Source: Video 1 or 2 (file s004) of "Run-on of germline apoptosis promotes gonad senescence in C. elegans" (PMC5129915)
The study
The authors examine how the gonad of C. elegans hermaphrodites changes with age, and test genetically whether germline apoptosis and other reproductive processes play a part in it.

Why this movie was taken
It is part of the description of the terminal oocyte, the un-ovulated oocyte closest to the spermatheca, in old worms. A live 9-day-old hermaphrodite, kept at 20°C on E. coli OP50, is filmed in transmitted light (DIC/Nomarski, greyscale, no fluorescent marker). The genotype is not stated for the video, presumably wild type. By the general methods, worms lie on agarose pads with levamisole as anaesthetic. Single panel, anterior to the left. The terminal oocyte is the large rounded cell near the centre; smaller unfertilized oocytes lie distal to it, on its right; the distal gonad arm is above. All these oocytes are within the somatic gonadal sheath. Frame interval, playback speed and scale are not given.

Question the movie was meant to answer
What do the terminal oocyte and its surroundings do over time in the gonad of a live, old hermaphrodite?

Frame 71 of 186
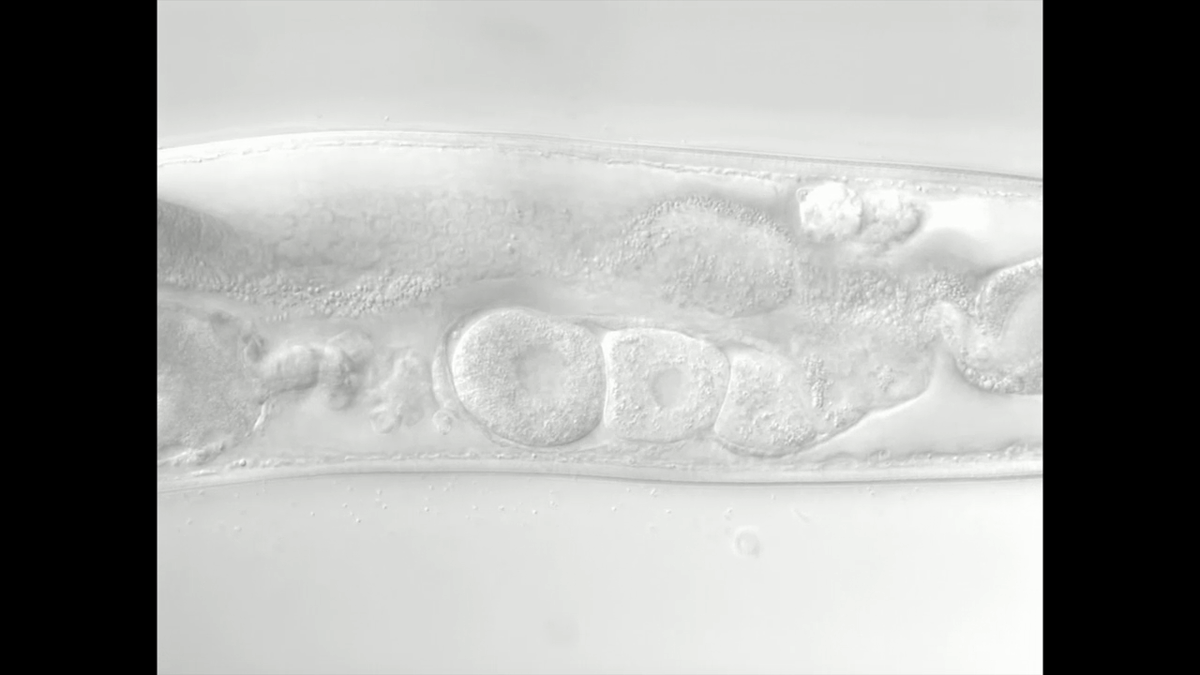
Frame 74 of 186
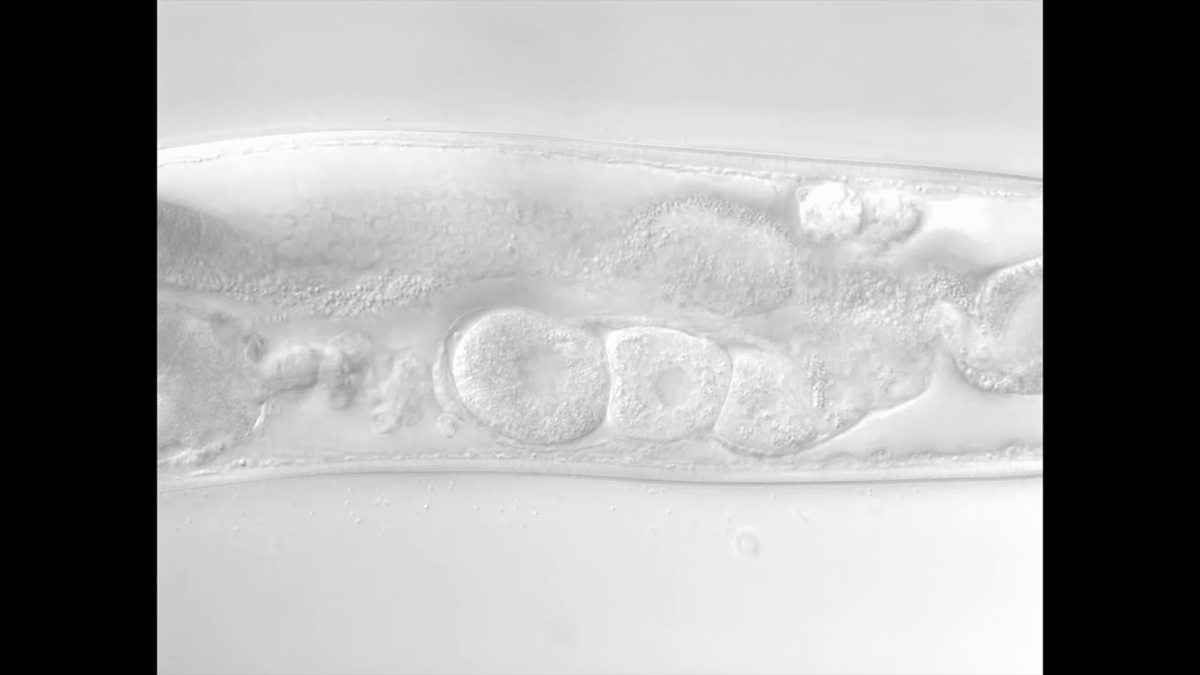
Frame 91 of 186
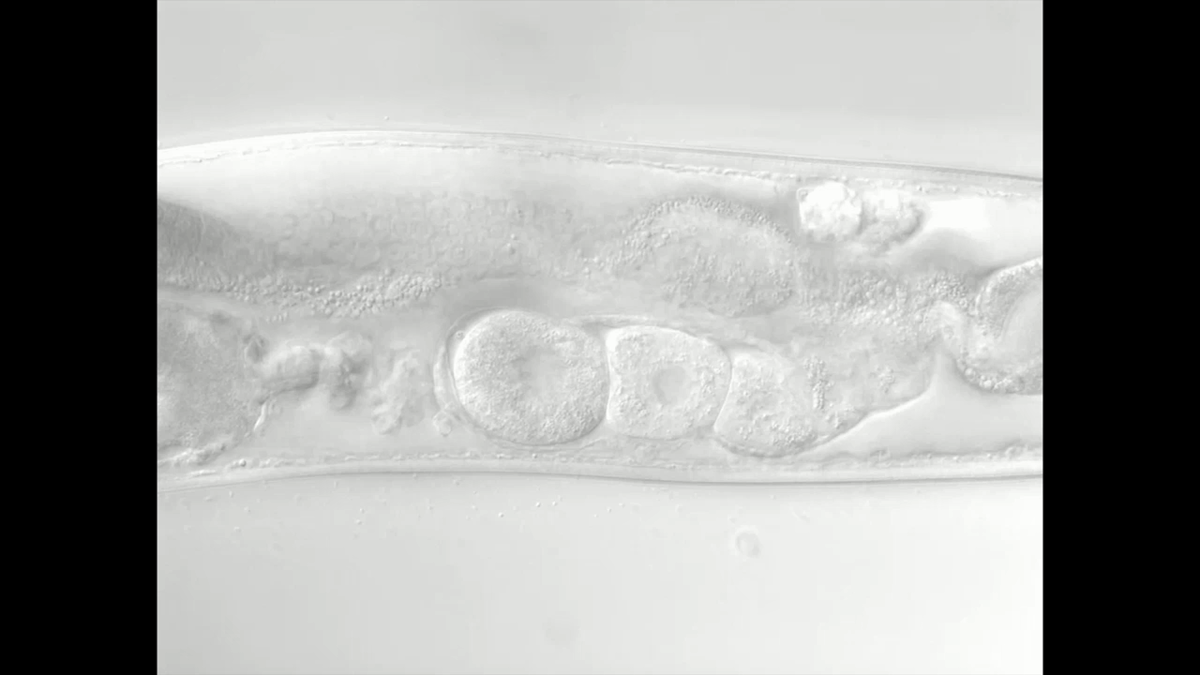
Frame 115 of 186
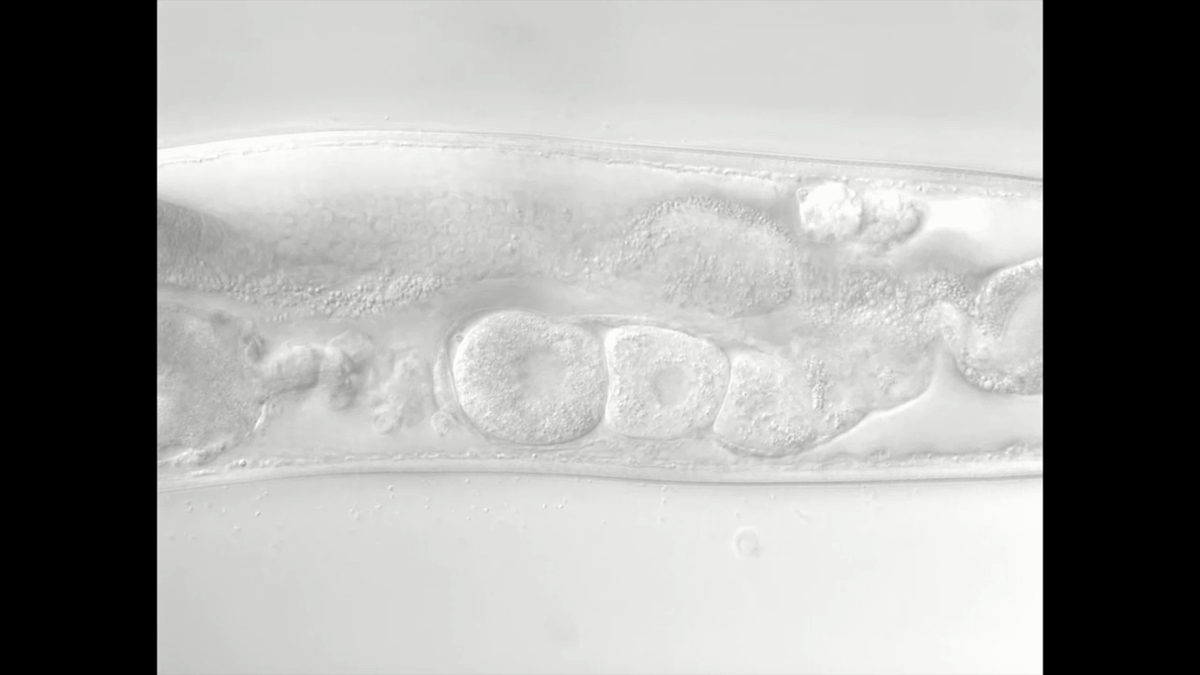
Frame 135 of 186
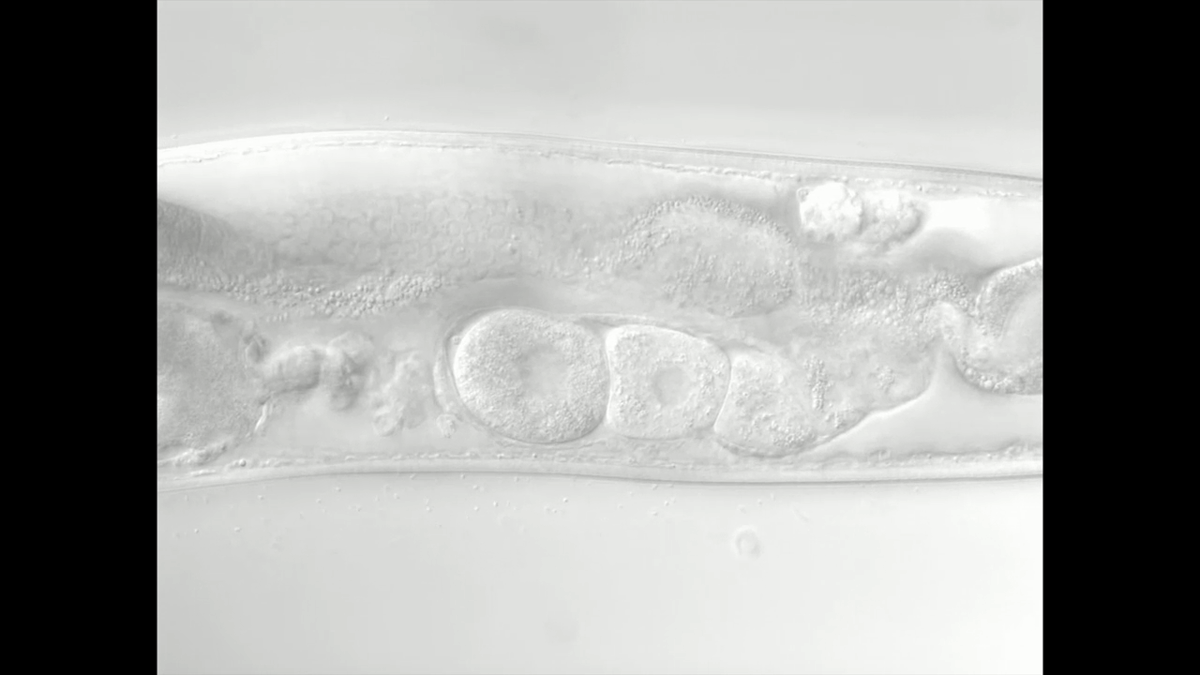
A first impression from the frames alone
The held-back oocyte undergoes two pull-and-release cycles, with its wrapping drawn distally and no ovulation. Seen: around frames 68-76 and 131-139 the small body and sheath cap shift distally while the terminal oocyte skews. They then go back more slowly, and the body wall stays still. In young worms, sheath contraction together with spermathecal dilation delivers the oocyte. Here the oocyte never advances. Inference: a surviving contractile programme in the old gonad may be acting without a working exit. This would make the terminal oocyte mechanically active cargo, not a quiescent cell. Force from the oocyte cortex dragging an attached sheath is not excluded.

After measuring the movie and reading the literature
Old worm's gonad wrapping twitches around stuck egg
In a 9-day-old worm, an egg that has not left the ovary and the wrapping around it twitch together without the egg being pushed out, which is what the paper's authors say this video shows; who pulls whom was not tested.

What cannot be decided first: this film has no sheath or oocyte marker, no perturbation and no young control, so the source of force is not tested. The one timing test available did not favour the sheath. The small body on the wrapping leads the oocyte in 0 of 2 events; the lower proximal oocyte starts in the frame before it, and both reach half of their movement in the same frame.

In old hermaphrodites the last un-ovulated oocyte sits within the gonadal sheath beside a shrunken spermatheca. In this one gonad, 2 of 2 reported excursions of the small body are real: 12.5 px peaking at frame 76 and 8.6 px at frame 139, against 0.9 px or less in a quiet period. Return is slower than onset in both, clearly in the first and mildly in the second. Wall, intestine and distal arm stay within 0.65 px, but the ventral wall has a tiny shift locked to both events, and proximal debris moves 1.5 px with the second. The oocyte does not ovulate.

The reading as two like cycles is wrong. In the first event the whole row shifts distally, fading from 10.4 px at the border of the terminal oocyte to 1.9 px in the third oocyte. In the second, the lower corner of the wrapping is drawn distally and the oocyte beside it is pressed inward, with the border moving only 2.7 px. A third, smaller movement occurs at frames 41-48, and the first release is incomplete.

Sheath contraction remains the best account (about 0.75), because of the confinement, the shared shift of three oocytes, and the known pull of sheath pair 5 over the oocyte in ordinary ovulation. A contractile oocyte (0.13) and spermathecal neck (0.10) remain open. In the paper's other video (1 of 1), gonad patches jerk while spermatheca, uterus and upper wall do not, but the lower wall patch gave three apparent slides that I cannot explain with certainty. The two-cycle pattern is not repeated.

The source paper already states that these oocytes twitch through spasmodic sheath contractions, citing these videos. Figures 1, 5 and 6 plot no movement. Failed entry is also known in young mutants. Only kinematic detail from one gonad is left, so the score is low. A sheath calcium reporter with sheath-specific or oocyte-specific myosin depletion would decide.

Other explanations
Oocyte cortical contraction dragging the attached sheath, about 0.13. For: the oocyte starts at the same time or one frame before the small body in 2 of 2 events. Against: second and third oocytes move with the terminal one in the first event; the small body moves further than the oocyte patch beside it (12.5 v 5.6; 8.6 v 6.9 px). Not excluded.
Contraction of the spermathecal neck, or uterine pressure, about 0.10. For: the second event is local to the spermathecal end, and debris there moves 1.5 px with it. Against: residual spermatheca patch in the main movie moved at most 0.9 px in the second event and late in the first; in s005 spermatheca and uterus have 0 runs above 2 px (maxima 0.87 and 0.63 px).
Body-wall twitch or defecation, about 0.01 for the main movie. Against: wall at most 0.53 px and intestine at most 0.36. For: small time-locked ventral wall shift; lower wall runs in s005.
Drift, focus or encoding artefact, about 0.01: motion is local and smooth in kymographs; the only near-duplicate frames are at the start.

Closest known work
Nearest: PMC5129915 (opened, the source): same movie, same twitching, same cause proposed. What is left: only the kinematic detail (one row-wide shift, one local draw at the spermathecal end, a smaller earlier shift) from 1 gonad.
PMC6473838 (opened): in normal ovulation sheath cells 3-4 push and pair 5 pulls the spermathecal neck over the oocyte; same kind of motion, but the oocyte leaves.
PMC7340503 (opened): sheath pushes the oocyte and pulls the open spermatheca over it; in pezo-1 mutants some oocytes fail to enter and slide back; mutant, not aged as here.
PMC5148669 (opened): formin mutants in which activated oocytes fail to enter the spermatheca; mutant, not aged as here.
PMC5998035 and PMC3378273 (opened in passages): unfertilized oocytes in old gonads; no sheath twitching in the passages returned.
PMC4814220 and PMC1994093: not openable.

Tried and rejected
My earlier statement that the small body leads the oocyte indentation in the second event: tested and withdrawn (0 of 2 events). My earlier statement that the oocyte moves without the small body at frames 40-55: withdrawn, both start together. My earlier statement that the small body moves at least as fast as the oocyte: withdrawn, half-rise frames are equal, and flow gave the border more displacement in the first event. First small-body patch in a check was misplaced; ventral wall patch in a check had correlations of 0.2-0.5; both replaced in a check (wall minimum 0.86). Rigid rotation of the oocyte rejected for the two outward phases (under 0.5 degree, R2 beyond translation 0-0.07). In s005, difference spikes about every 90 frames coincide with background jumps and are read as encoding. The s005 low-oocyte patch (median correlation 0.53; lowest 0.39 at a run peak) and the main lower-middle oocyte patch in the first event (minimum 0.35) are weak. One call failed for memory.

